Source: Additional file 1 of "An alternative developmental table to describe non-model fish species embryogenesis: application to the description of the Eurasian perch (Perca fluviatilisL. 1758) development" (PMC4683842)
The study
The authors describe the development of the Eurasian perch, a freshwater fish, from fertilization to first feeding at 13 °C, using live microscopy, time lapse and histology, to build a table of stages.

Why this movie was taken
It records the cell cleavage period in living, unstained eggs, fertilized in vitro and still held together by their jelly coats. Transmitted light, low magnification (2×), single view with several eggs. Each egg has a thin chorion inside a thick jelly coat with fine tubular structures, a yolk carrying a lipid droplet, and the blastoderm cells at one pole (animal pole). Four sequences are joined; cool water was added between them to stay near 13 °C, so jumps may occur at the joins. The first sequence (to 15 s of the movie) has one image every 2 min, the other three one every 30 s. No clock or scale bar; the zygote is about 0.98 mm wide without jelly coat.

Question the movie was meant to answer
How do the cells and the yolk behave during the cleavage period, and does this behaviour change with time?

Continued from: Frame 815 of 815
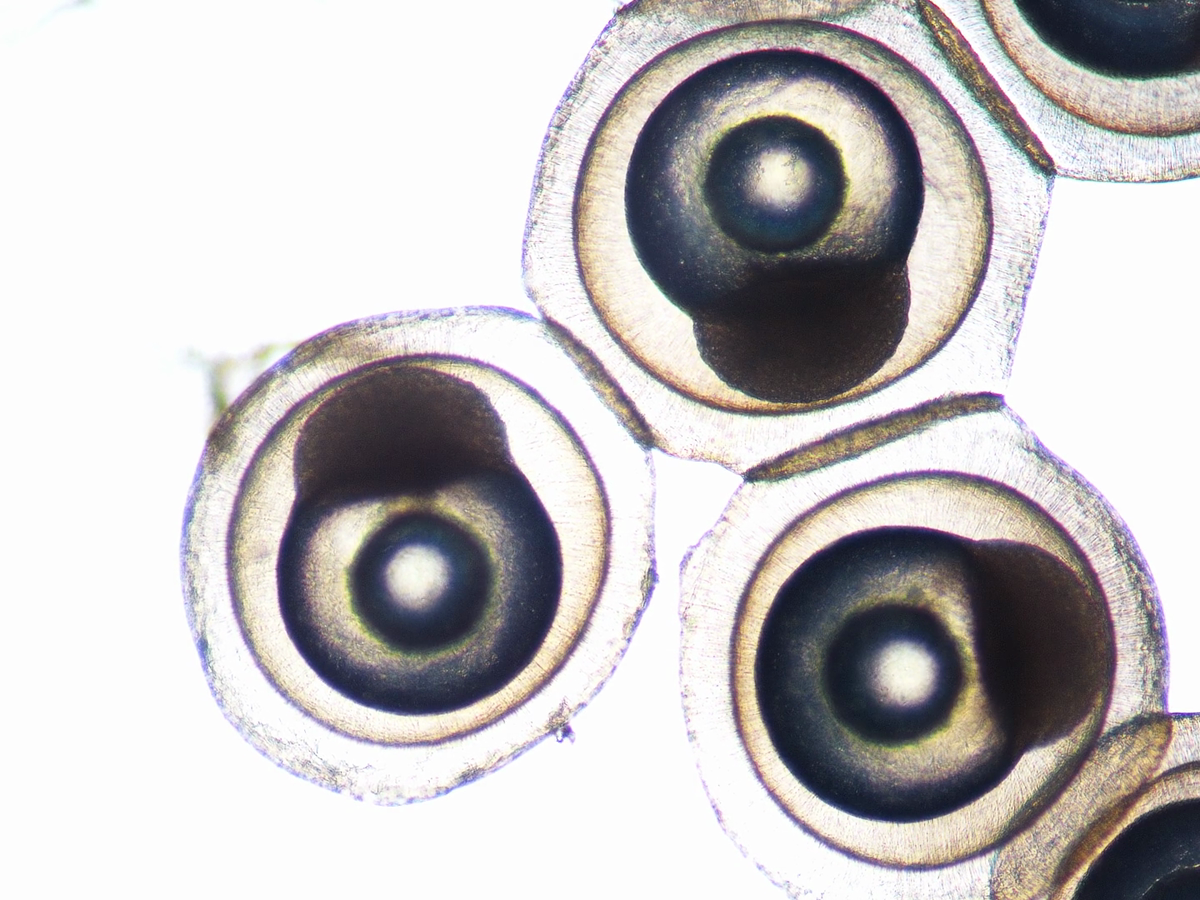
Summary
Perch embryos cleave meroblastically: the cap of cytoplasm at the animal pole divides repeatedly without growing, while the yolk stays whole. Known teleost biology suggests maternal Cdk1 cycles drive division and actomyosin tension. The embryos start at about two cells (frame 1). They reach four by frame 91, eight by frame 215 and roughly 32 by frame 319; later counts are inferred from rhythm. In each cycle, blastomeres flatten together, furrow, then round up. Until about frame 359 (near 15 s), the yolk also becomes angular or elongated, then rounds again. After the join near frame 363, lobes become smaller, the mosaic finer and the yolk gradually rounder, while the caps start to narrow steadily. Beside the cap, ripples on the yolk still come and go with each division to about frame 690. The last shared round of edge beading, probably the eleventh cleavage, peaks near frame 661. At frame 815 (about 34 s), each blastoderm is a compact mound with no visible epiboly. In the first sequence one movie frame stands for 30 s, and new furrows appear about 92, 84, 74 and 74 frames apart (46 to 37 min). Later cycles fill about 52-60 frames, or 26-30 min if each image fills one frame. Warming of the dish or a real shortening of the cycle could explain this.

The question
Largely answered. Blastomeres alternate between rounding and flattening with each division, and the yolk deforms recurrently, mostly while cells are flattened, rounding as new furrows appear (frames 91–359). This behaviour changes. In the left embryo the yolk outline departs from a circle by about 1.7% near frame 105 and 1.4% near frame 265, but by less than 1% after frame 455. Cells still cycle then, and by frames 737–815 cell rounding is nearly invisible. The yolk does not fall silent: its surface beside the cap ripples about every 60 movie frames (left embryo near frames 491, 557, 619 and 679), so yolk movement becomes smaller and confined to the margin. The movie does not show whether the yolk cortex, the margin or the blastomeres generate the force. Overlap, joins and low magnification also prevent reliable late counts.

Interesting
1. Yolk deformation is offset from cell rounding: at frames 107 and 359 the yolk is pointed while the cells lie flattened. A travelling contraction, like the surface contraction waves that Cdk1 times through Rho and myosin in other large eggs [PMC5636809], could cause this. I am moderately sure of the offset, less of the cause. Live actin and myosin reporters, with local inhibition of myosin, would test it.

2. The blastoderm narrows by about 30%, in all three embryos, so chance turning is unlikely. In the upper embryo nearly all of this comes after frame 363, once the sixth cleavage is under way. Horizontal divisions stacking the cells would fit that timing; adhesion or margin tension could also gather them. I am fairly sure of the narrowing. Side-view 3D imaging and reduced cadherin function would separate these causes.

3. Ripples beside the left and lower-right caps return once per cycle, peaking shortly after the lobes on the upper cap, and then die away after about frame 690. They may be marginal blastomeres bulging over the yolk, folds of a contracting yolk cortex, or, late on, a forming yolk syncytial layer. I am fairly sure of the rhythm, unsure of the structure; nuclear, membrane and actin labels at higher magnification would distinguish them.

